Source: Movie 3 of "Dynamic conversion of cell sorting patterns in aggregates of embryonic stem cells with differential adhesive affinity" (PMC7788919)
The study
The authors mix mouse embryonic stem (ES) cell lines that differ in cell-cell adhesion, let them aggregate in suspension culture, and follow where each cell type lies. The lines are wild type and E-cadherin null (line 9j), which lacks the main adhesion molecule of early embryonic cells.

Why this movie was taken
It is one of two recordings of the same kind of mixture, alongside a control mixture of labelled and unlabelled wild-type cells. Single cells were mixed 1:1 on a non-adhesive dish. Green is GFP in the wild-type cells (line CFG37; described as GFP-histone H2B under the beta-actin promoter, elsewhere simply as a beta-actin-promoter GFP transgene). E-cadherin-null cells are unlabelled and seen only in the greyscale transmitted-light image. Single panel, labelled "WT x Ecad-/-" with WT in green. Printed clock 00:00 to 48:00 (h:min), one frame every 20 min, 145 frames. Scale bar 100 µm. The small bright specks in the background are not explained.

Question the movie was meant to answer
How do the wild-type and E-cadherin-null cells, and any groups they form, behave and arrange relative to each other over 48 h?

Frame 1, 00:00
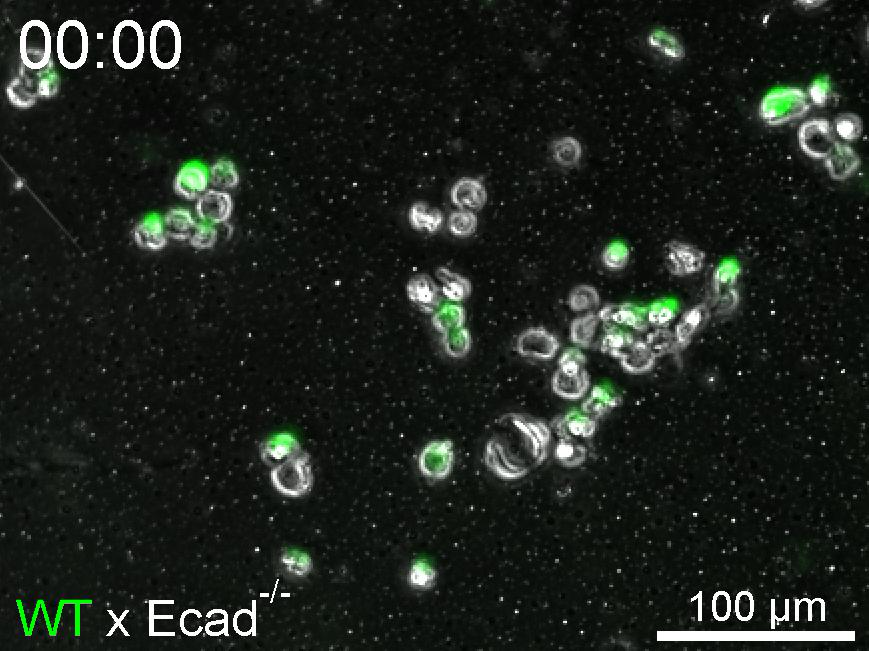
Two kinds of mouse ES cell share a dish made to resist attachment, so the main footholds available are other cells. In wild-type cells, E-cadherin binds E-cadherin on a neighbour in a calcium-dependent way, and catenins couple it to cortical actin. From other work, this coupling lets a first touch widen into a broad, stable contact and draws cells into compact aggregates. Cells without E-cadherin are not simply short of adhesion molecules: this null line carries about six times more N-cadherin than wild type, yet aggregates more slowly (PMC3925315), so N-cadherin does not make up for the loss. The experiment asks whether this difference alone is enough to make an initially mixed population sort, and whether the resulting groups stay joined or separate.

At the start the population is dispersed and barely cohesive. Single cells lie among pairs, short chains and one larger loose cluster. Most cells are still round with their own outlines, meeting at narrow contacts, so compaction has not begun. GFP-positive wild-type cells touch unlabelled, presumably E-cadherin-null cells in several groups, which may reflect chance settling or incomplete dissociation rather than selective adhesion. GFP is offset slightly from the outlines, so identity is less certain in crowded spots. A few highly refractile, irregular cells are probably damaged by dissociation, and a smooth ringed body about 30 µm across, much wider than the cells and without GFP, is perhaps a swollen cell or a vesicle.

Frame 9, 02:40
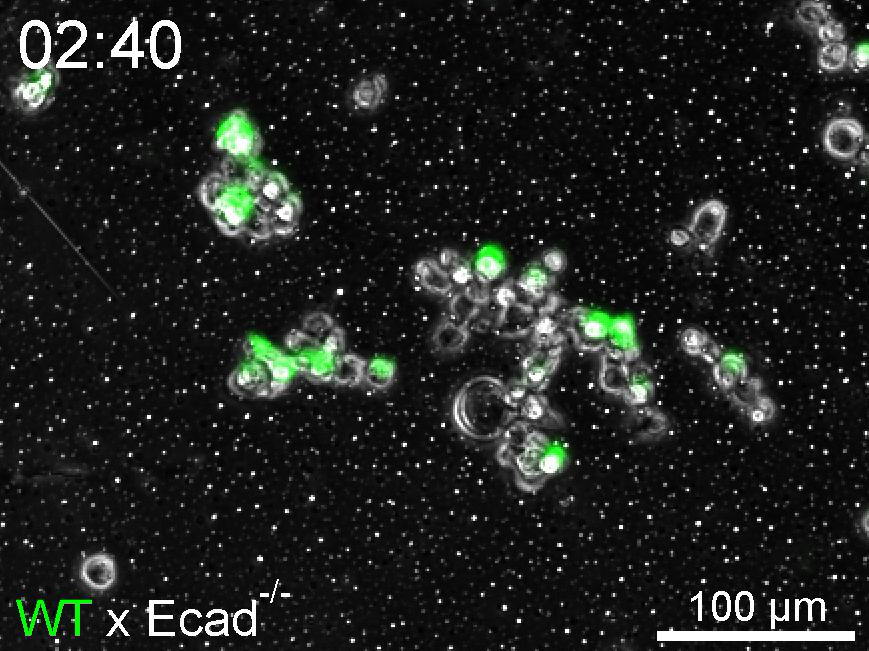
Encounters are now turning scattered cells into larger mixed aggregates, and the first sign of sorting is that wild-type cells begin to hold together within them. Much of the gathering happens in the first hour or so, probably as cells and small groups drift into one another on a surface that cannot hold them. By 02:40 the two left-hand aggregates contain nearly continuous GFP-positive patches in which individual cells are harder to distinguish, as expected if E-cadherin contacts are widening, though overlapping cells could look similar.

Most unlabelled cells remain round and separately outlined, in open clusters and chains. They do adhere, perhaps through other adhesion molecules, but their groups look easily rearranged: the central assembly joins up, then loosens into branches with a separate chain nearby. Sorting is far from complete, since wild-type cells remain scattered among unlabelled ones and the patches still carry unlabelled neighbours. Chance meeting followed by selective retention would explain this without cells seeking their own kind.

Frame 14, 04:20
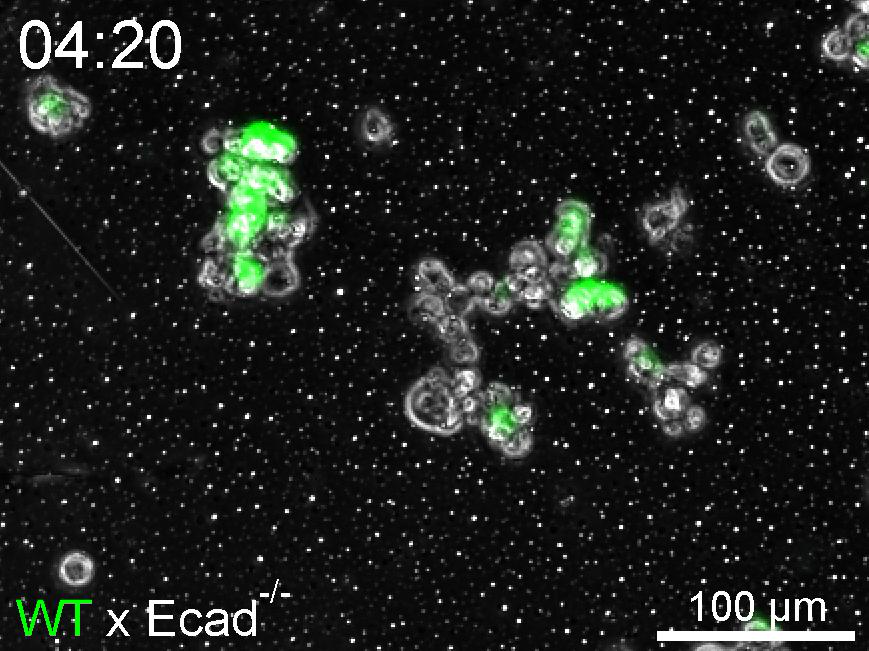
Wild-type cells are now joining across aggregates, so small pockets are becoming a larger shared domain. The two left-hand aggregates meet by about 03:20, with mostly unlabelled cells between their GFP-positive ends. This mixed bridge lasts through 04:00. By 04:20 the wild-type patches form a nearly continuous column, with unlabelled cells mainly along its sides and lower end. Probably the weakly held null cells gave way while wild-type contacts, once made, widened and held through E-cadherin. Tumbling of the aggregate could also bring patches into line in projection, so how long the column lasts is the better test.

The central assembly shows the contrast. Its unlabelled cells gather into a broad clump by 04:00, then open into thin chains within 20 minutes, while its brighter wild-type cells come to lie close together at one end. Null cells therefore still adhere, but their contacts do not hold a compact shape. Sorting remains incomplete, with some wild-type cells still among unlabelled neighbours.

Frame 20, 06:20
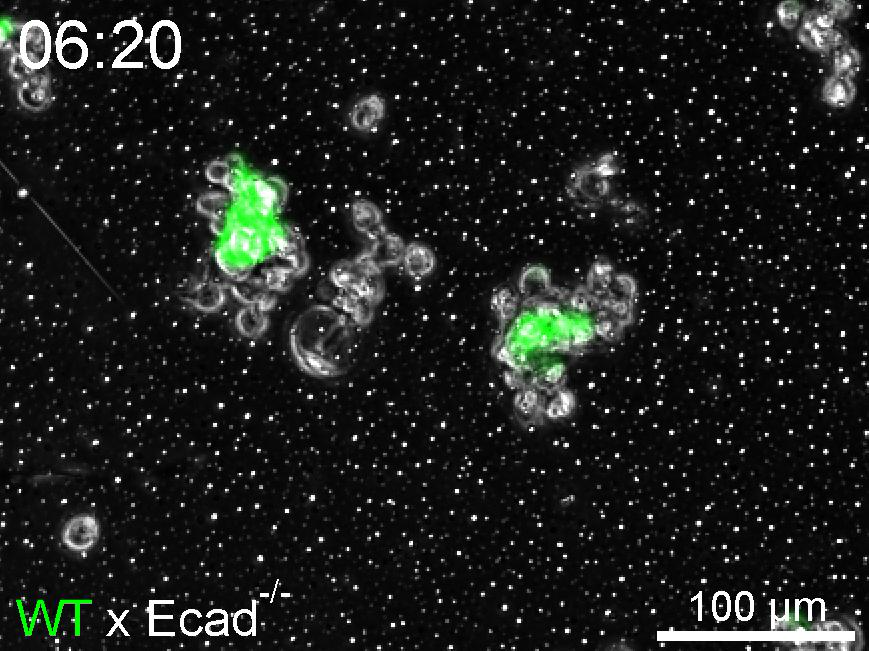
Wild-type cells are now compacting as well as collecting, and null cells are being left at the margins or outside. The left aggregate's wild-type column, nearly 90 µm long at 04:20, is shorter and thicker at 04:40, and its main part is nearly round by 05:20. After some reshaping, including one GFP-positive cell lying apart at 05:00, it is a continuous mass about 53 by 32 µm with unlabelled cells mostly around it by 06:20. Its persistence for two hours favours real cohesion over chance alignment in projection. Probably E-cadherin contacts widen while cortical tension shortens the group.

The central assembly divides in the same way. Its wild-type cells gather into one patch by 05:20, and by 05:40 a chain of apparently only unlabelled cells has come away, with the large ringed body at its end. That chain keeps changing shape but does not scatter, so null cells still adhere weakly. By 06:00 the wild-type-rich part has met the two smaller mixed groups nearby, and at 06:20 a central wild-type band is flanked by unlabelled cells. Collisions thus still bring null cells back, while sorting moves them outward.

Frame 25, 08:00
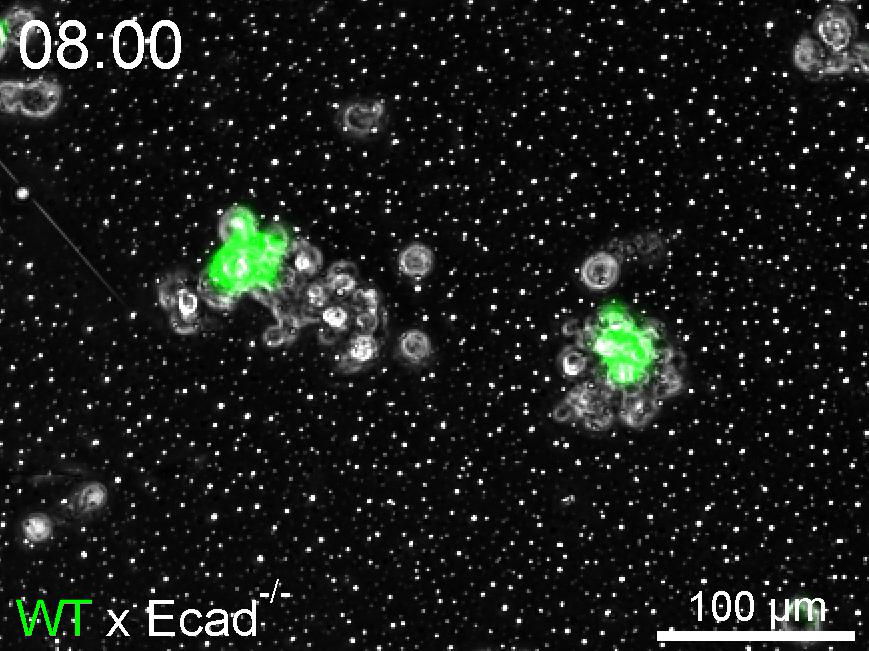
Wild-type cells are tightening into cores while null cells form a loose, changeable fringe. In the right aggregate, the wild-type band shortens into a compact patch by 07:40, with unlabelled cells around much of it. A faintly GFP-positive cell lies apart at its edge through 07:40. By 08:00 a GFP-positive lobe projects from the core on that side, so this cell may have touched the core, but touching is not yet joining. The left wild-type mass changes shape repeatedly but never splits; its knobbly outline shows that smoothing is incomplete.

The null chain that came away at 05:40 rejoins this left aggregate by about 07:00, linking up through other unlabelled cells rather than mixing into the wild-type mass. Its end cell is free by 07:20. Attachment thus appears reversible for null cells but persistent for wild-type cells, consistent with weaker adhesion without E-cadherin. The left fringe is lopsided, perhaps because it joined from one side and because null cells spread poorly over the core.

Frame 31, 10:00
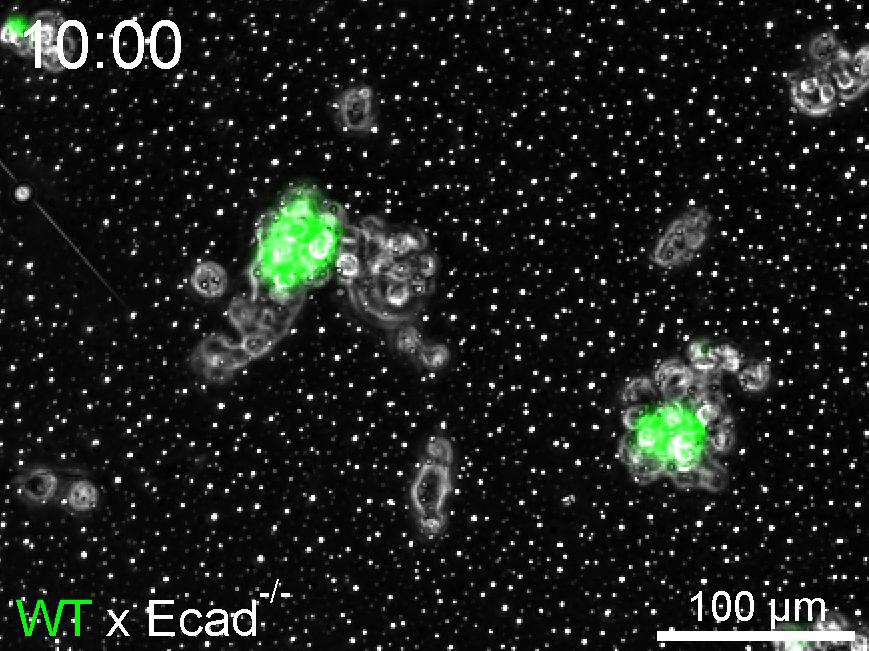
The wild-type groups now behave as cohesive bodies while their null coats keep rearranging. In the left aggregate, the knobbly wild-type mass becomes a more compact oval by 10:00, as expected if E-cadherin contacts widen and cortical tension reduces exposed surface. The null cells do not enclose it. They gather into a clump on one side and a strand on another, and a free unlabelled cell joins the clump by about 09:00. The large ringed body that came with the null chain stays in this clump, with a smooth outline about 38 µm across at 08:40; it could be a swollen cell or a fluid-filled vesicle, and is not a group of null cells compacting.

In the right aggregate, the wild-type core rounds by 08:40 and lies exposed on one side through 09:20, then is largely ringed by null cells again from 09:40. Tumbling or fringe movement could explain this, so true envelopment is uncertain. A faintly GFP-positive cell lies in the fringe from 08:20 and is still there at 09:40 and 10:00, probably the stray seen earlier. One contact was apparently not enough to capture it, perhaps because it is damaged or expresses little, and sorting is not complete.

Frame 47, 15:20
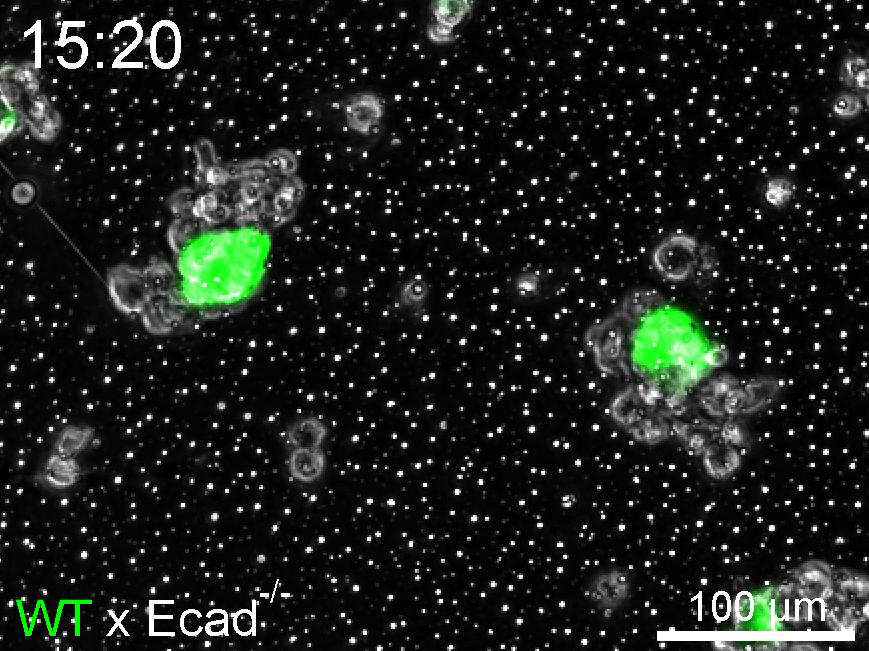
Wild-type cores are now compacting without gaining a complete null-cell coat, so sorting looks more like side-by-side grouping than stable envelopment. In the left aggregate, the GFP-positive mass puts out a lobe by 12:00 that appears almost separate at 13:40, when the whole is about 70 µm long, but is one mass again by 14:00 and a smooth-edged oval about 50 µm long by 15:20. Probably a wild-type subgroup was only narrowly joined, and E-cadherin contacts then widened to draw it back in; tumbling could exaggerate the gap in projection. Wild-type cohesion is therefore strong but not rigid.

Null cells persist as two loose clumps on this core, leaving much of its edge exposed. In the right aggregate, the ring seen at 10:00 has likewise given way to lopsided clumps around a rounder core, so that enclosure was temporary. Two unlabelled cells beside the left aggregate at 11:40 lie apart by 12:40, further evidence of weak attachment. The faint stray cell is no longer distinguishable, though its fate is unclear.

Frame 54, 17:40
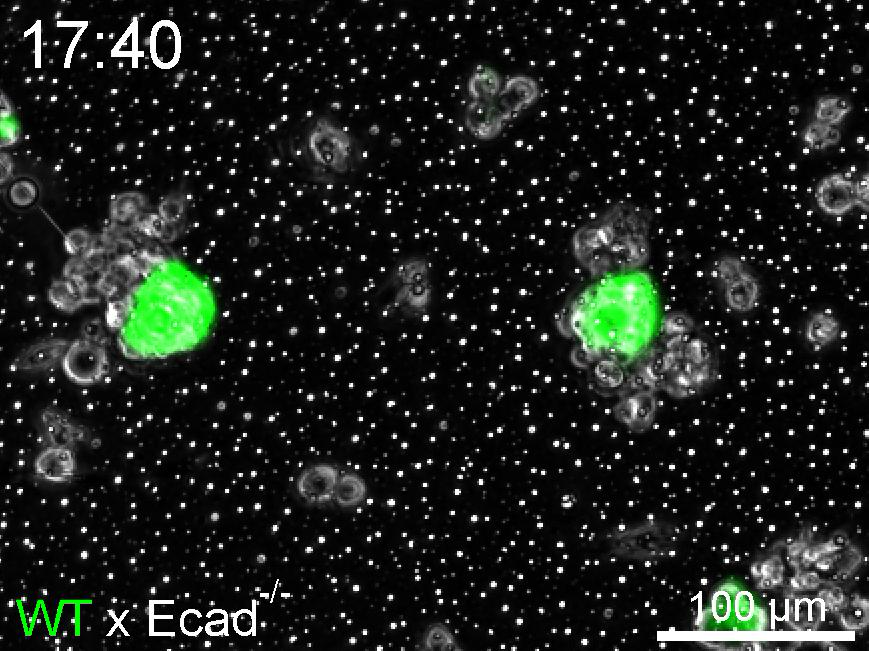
Wild-type cells now hold smooth, persistent cores, while the null cells around them show more obvious protrusive activity without covering them. The left core stays whole as it rounds by 17:40, with one side bare and most null cells gathered on the opposite side. Its smaller null clump loosens, leaving a large round cell and an elongated one at the margin.

The right core also stays intact while its aggregate moves one way until about 16:40 and then back, carrying null clumps along. These cells are therefore attached, but their arrangement changes within 20 minutes: elongated unlabelled cells near the core at 17:00 lie along and project from it at 17:20, then the fringe is mostly rounded clumps again at 17:40. Such shapes suggest active cytoskeletal remodelling, and crawling or pulling may help move the aggregate, though drift could too. A free unlabelled cell also becomes faint and elongated, so some cells may grip the dish weakly even though it is meant to be non-adhesive.

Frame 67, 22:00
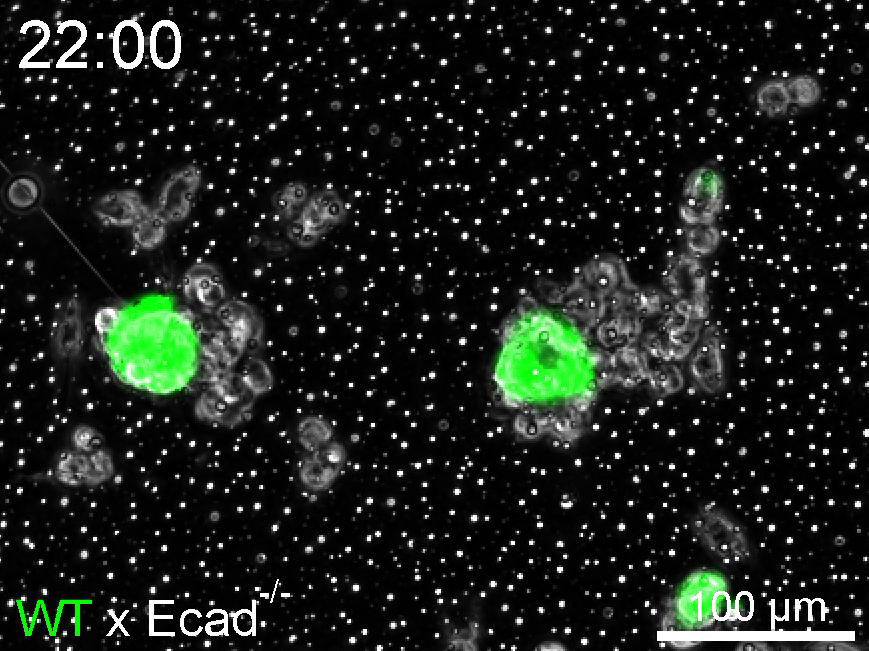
Null cells are now collecting into one broad, loose mass beside each wild-type core, strengthening the case for side-by-side segregation over envelopment. In the left aggregate, they shift around the core to its opposite flank, and a trio of unlabelled cells lies apart by 22:00, probably shed from the fringe. The core rounds again, with a bright lobe on one edge that could be a late-smoothing subgroup.

In the right aggregate, separate null clumps merge by about 20:00 into an open raft whose cells keep individual outlines, while the core stays compact and shifts about 50 µm by 22:00 without separating from it. A small free group carrying one faintly GFP-positive cell then links to the raft's far end, so this cell reaches the aggregate through null neighbours but not the core.

A GFP-poor spot appears near the middle of that core at 20:20 and is clearest at 20:40. It is faint at 21:20–21:40 and clear again at 22:00. It could be a trapped or overlying null cell, a dying cell or an early cavity; projection cannot distinguish them.

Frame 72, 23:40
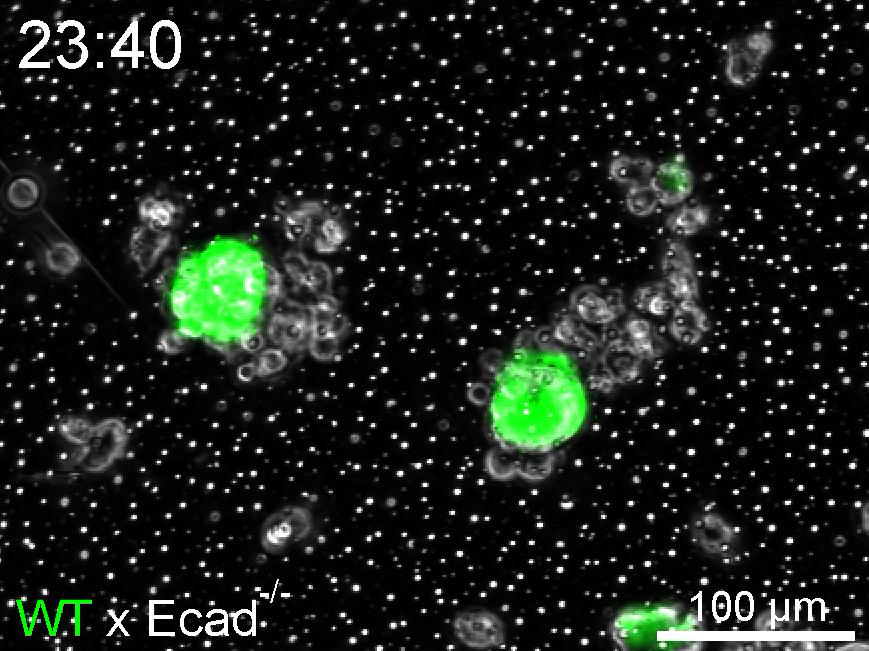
The contrast in contact stability now shows when the aggregates move: wild-type cores travel as units, while null masses stretch, loosen and re-form behind them. The left core absorbs its bright lobe into a single outline by 22:20, then changes shape without splitting. It shifts about 25 µm between 23:20 and 23:40, carrying its null clump along and coming close to free null groups. The right core shifts by a similar amount in that step, while its null raft is drawn into a narrower band but stays attached. So weak null adhesion still resists some pulling, whether the force comes from crawling, drift or neighbours.

The small group with the faintly GFP-positive cell separates from the raft by about 23:00 and nearly or fully relinks by 23:40, so the link reported at 22:00 was not lasting.

The GFP-poor spot in the right core changes shape, lies off-centre at 23:00 and is back near the middle, fainter, at 23:40. It never leaves the middle region for long. A moving or overlying cell and a small cavity seen from changing angles both remain possible, and near-saturated GFP can hide the spot.

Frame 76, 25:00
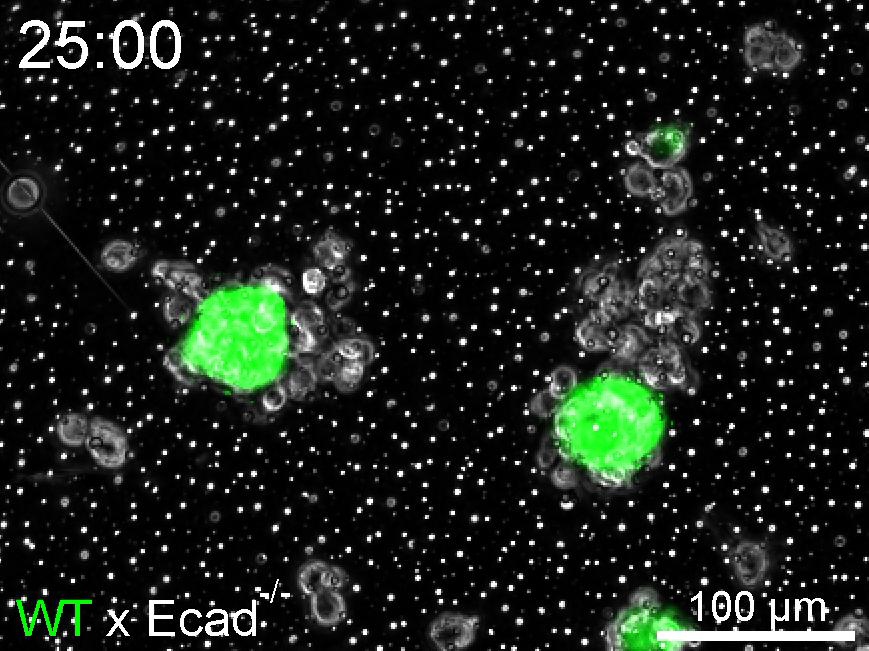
Both wild-type cores now deform and recover as units, behaving like cohesive, fluid-like tissue. The right core turns square by 24:00, stays angular at 24:20 and is round again by 24:40, while the left one lengthens to about 60 by 47 µm by 24:40 and shortens again by 25:00, though with an angular corner. Null cells may tug at the corners, or wild-type cells may be rearranging; tension at the core surface, with E-cadherin holding the contacts, probably restores the round shape.

The null raft beside the right core gathers from a drawn-out band into a broader clump without mixing in. Between 24:40 and 25:00 the core shifts about 30 µm while the raft hardly moves, so the two swing about a narrow, persistent junction. Segregated groups can thus stay joined.

The group with the faint GFP-positive cell links to the raft at 24:00 but is off again from 24:20. A nearby unlabelled cell comes free, moves away and lies elongated by 25:00.

The right core's GFP-poor patch is not evident by 25:00.

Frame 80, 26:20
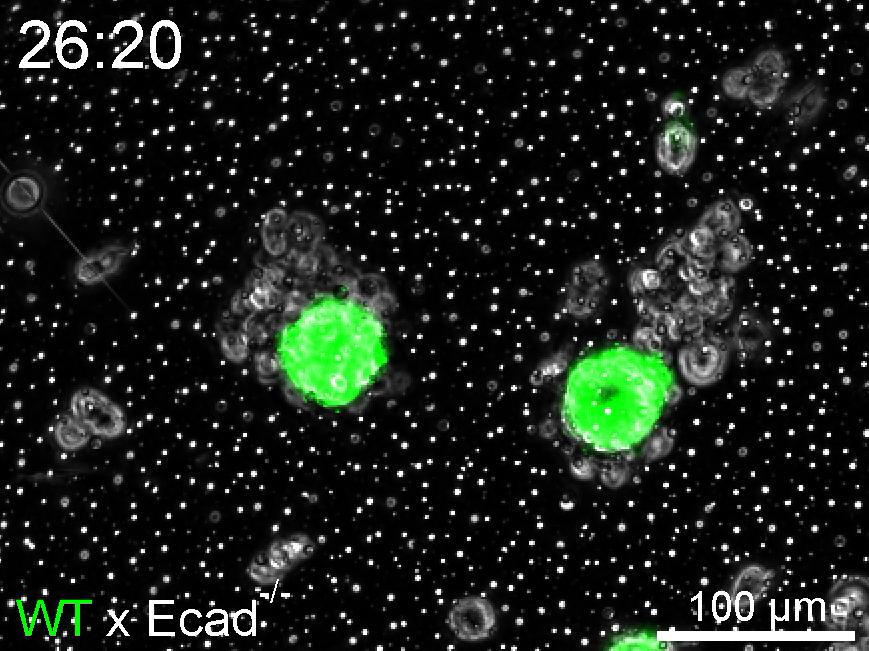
The left wild-type core again deforms and recovers as one unit while its whole aggregate travels toward the right one, and its null cells regroup on one side. The core carries a pointed corner from 25:20 to 26:00, then rounds up by 26:20 as it shifts about 35 µm in 20 minutes. Over the interval it moves nearly 50 µm, the right core only about 15 µm, so their centre spacing falls from about 190 to 145 µm. Such unequal movement is not drift of the whole field; crawling on a weakly held dish or local flow could cause it. The two null clumps gather on the core's trailing flank, leaving the opposite edge mostly bare. Since the corner lies away from most null cells, pulling by the main clump is a less likely cause; wild-type rearrangement is plausible, with surface tension then restoring the round shape.

The null raft beside the right core sheds a small cluster by 26:00 but keeps its narrow junction with the core. A GFP-poor spot is distinct again in that core at 26:20, fitting an overlying cell or rotation better than a steadily growing cavity.

The faint GFP-positive cell loses its two unlabelled companions, and its signal becomes patchy beside a refractile body. It may be dying, so it is poor evidence about sorting of healthy wild-type cells.

